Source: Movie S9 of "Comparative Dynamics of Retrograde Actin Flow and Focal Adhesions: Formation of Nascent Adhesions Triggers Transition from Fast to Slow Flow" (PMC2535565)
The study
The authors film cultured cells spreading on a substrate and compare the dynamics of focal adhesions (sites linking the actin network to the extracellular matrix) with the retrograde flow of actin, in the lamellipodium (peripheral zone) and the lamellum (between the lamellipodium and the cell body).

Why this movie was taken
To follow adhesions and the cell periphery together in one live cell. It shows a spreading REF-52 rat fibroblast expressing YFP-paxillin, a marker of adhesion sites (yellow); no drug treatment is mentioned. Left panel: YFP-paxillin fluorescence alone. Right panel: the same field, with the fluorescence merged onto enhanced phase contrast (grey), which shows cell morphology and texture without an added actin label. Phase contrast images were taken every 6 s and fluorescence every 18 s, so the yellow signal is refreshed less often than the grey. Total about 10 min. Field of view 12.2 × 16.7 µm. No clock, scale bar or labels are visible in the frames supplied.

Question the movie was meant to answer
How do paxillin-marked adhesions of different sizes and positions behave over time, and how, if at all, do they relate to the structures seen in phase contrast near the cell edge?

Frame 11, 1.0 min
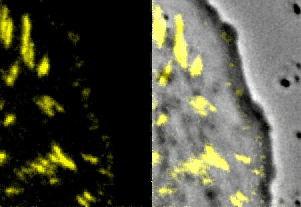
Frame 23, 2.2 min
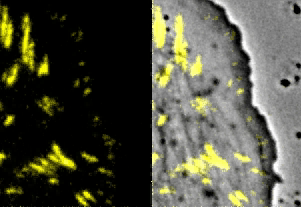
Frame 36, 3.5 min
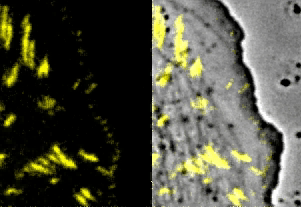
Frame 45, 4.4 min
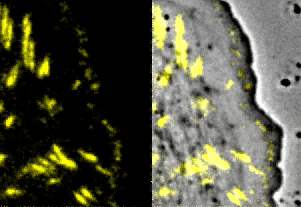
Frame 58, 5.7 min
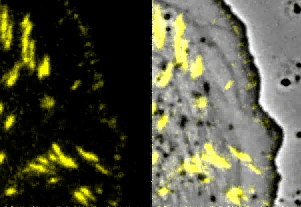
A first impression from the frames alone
An adhesion site almost loses its paxillin and later regains it in the same place. Seen: a spot founded at the rim in the first minute remains until about 2.8 min, is barely detectable or flickering from about 3 to 5 min, and is clear again at the same place by about 5.4 min, after the edge has moved on. It then brightens and persists. Inference: integrin or another scaffold, or a matrix feature, may mark the site while paxillin leaves and returns. Regrowth so far behind the rim is unexpected if new adhesions form only at the lamellipodium base. Focus change or weak signal could account for some of the gap, but the inner adhesion nearby remains visible through it.

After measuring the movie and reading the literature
A small cell foothold fades briefly, then strengthens
One of many small adhesion spots at the edge of one spreading cell nearly lost its paxillin for two 18-second samples, and paxillin was seen again within about 0.2 µm while the spot was still close to the edge, so it may be the same adhesion or a new neighbour.

What cannot be said comes first. Only paxillin is labelled and the background has been cut to zero, so these data cannot show whether one adhesion survived the gap or what marked its position. The claim rests on one spot in one cell and two samples.

As a fibroblast spreads, tiny adhesions form under its thin front, and most vanish within minutes. The first reader chose one that seemed to vanish for two minutes and reappear far behind the rim.

The fade is there. The peak is 74-107 over most of 1.2-2.7 min, drops to 15 and 23 at 3.0 and 3.3 min, and is about half restored at 3.6 min. Fluorescence is refreshed every 18 s, so the near loss is two samples. From 3.6 min paxillin is present in every sample tested to 6.9 min (0 of 38 independent empty boxes as bright). Inside the dip, 1 of 38 empty boxes matches it, so a surviving remnant is only suggestive.

The surprising part fails. At its return the spot is about 1.4 µm from the edge, as before the fade, and under the dark rim; the boundary passes and an arc leaves the site only at about frame 42. Strengthening 2.5-3.3 µm from the edge comes later, in a spot already visible.

'The same place' is also weaker than it looks. The returning signal is on the outward side of the old one by up to 0.16 µm, and rim positions chosen without regard to the site receive a spot within 3 px in 15-25% of cases at frames 37-46. A new rim adhesion beside a lost one is therefore a serious rival. The fade may also be exaggerated: the rim belt is dim in the same samples and another faint spot fades and returns together with this one, though a fitted offset correction leaves the dip. Focus and drift are not the cause. The inner neighbour, the other early rim spot followed, never nearly vanished.

Three other movies gave no clean repeat; of 66 automated hits the 7 viewed were not discrete returning spots, and 59 were not viewed.

The source paper uses this movie for continuous turnover and does not follow this spot; its text and all five figures were checked. The nearest paper opened, PMC8009661, describes falling non-maturing and steadily rising maturing nascent adhesions. What might be left as new is one mixed trace, if it is one adhesion. My reading, at even odds, is an ordinary weak nascent adhesion that fluctuated and then stabilised.

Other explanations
(1) Old spot lost and a new rim spot founded 0.1-0.2 µm outward, about 0.25 (raised from 0.1). For: outward-shifted return, chance 15-25% at the rim, return within the rim zone where new adhesions normally form. Against: shift is below the optical resolution and the halves are equal again later. (2) Weak signal pushed under the clipped display background, main cause about 0.15 and a contributor. For: belt 184 and 190 in the dip against 205 before and 303 after; a second faint spot (y106, x91) falls 2204 to 916 and 773 and returns to 2832 with it. Against: offset correction leaves 17 and 29, inner adhesion steady. (3) Membrane lift in edge retraction at frames 25-34, about 0.05; not testable in widefield epifluorescence. (4) Paxillin leaves while integrin, another scaffold or a matrix mark holds the site, about 0.05; no such channel. (5) Focus, drift, repeated frames: below 0.02 as cause; sharpness steady, drift at most 1.5 px, regular frame holding.

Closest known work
Nearest: PMC8009661 (opened, passages): nascent adhesions tracked for talin, vinculin or paxillin; non-maturing ones rise and fall over about 6-7 min, maturing ones rise steadily. Same structures and time scale; left as new only a single trace that nearly falls to zero and then rises, if it is one adhesion. PMC10325090 (opened): model; abstract says nascent adhesions undergo cycles of disassembly and reassembly or stabilise at actin fibres; no tracked site. PMC4167701 (opened): REF52 beta3-integrin filopodial adhesions mature with lamellipodium pauses and cycles; same cell line, other adhesion type, no paxillin gap. PMC7746844 (opened, review): short lifetimes, clusters allow quick rebinding. PMC10435235 (opened): Cas and integrin clusters precede vinculin by about 45-60 s; a marked site before arrival, not loss and return. PMC2535565 (source, opened): turnover and boundary advance.

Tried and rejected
Rejected: 'absent for 3-5 min' (two samples only); 'regrowth far behind the rim' for the return (true only of the later strengthening); focus, drift and repeated frames as cause; my own 3% chance figure for the return (rim-matched value is 15-25%); my own 0-of-2321 statement (unequal test, redone); the inner adhesion as a second dip-then-mature case. Automated hits in other movies were rejected after viewing 7 of 66; the other 59, all S8, were not viewed. The arc link stays inference.

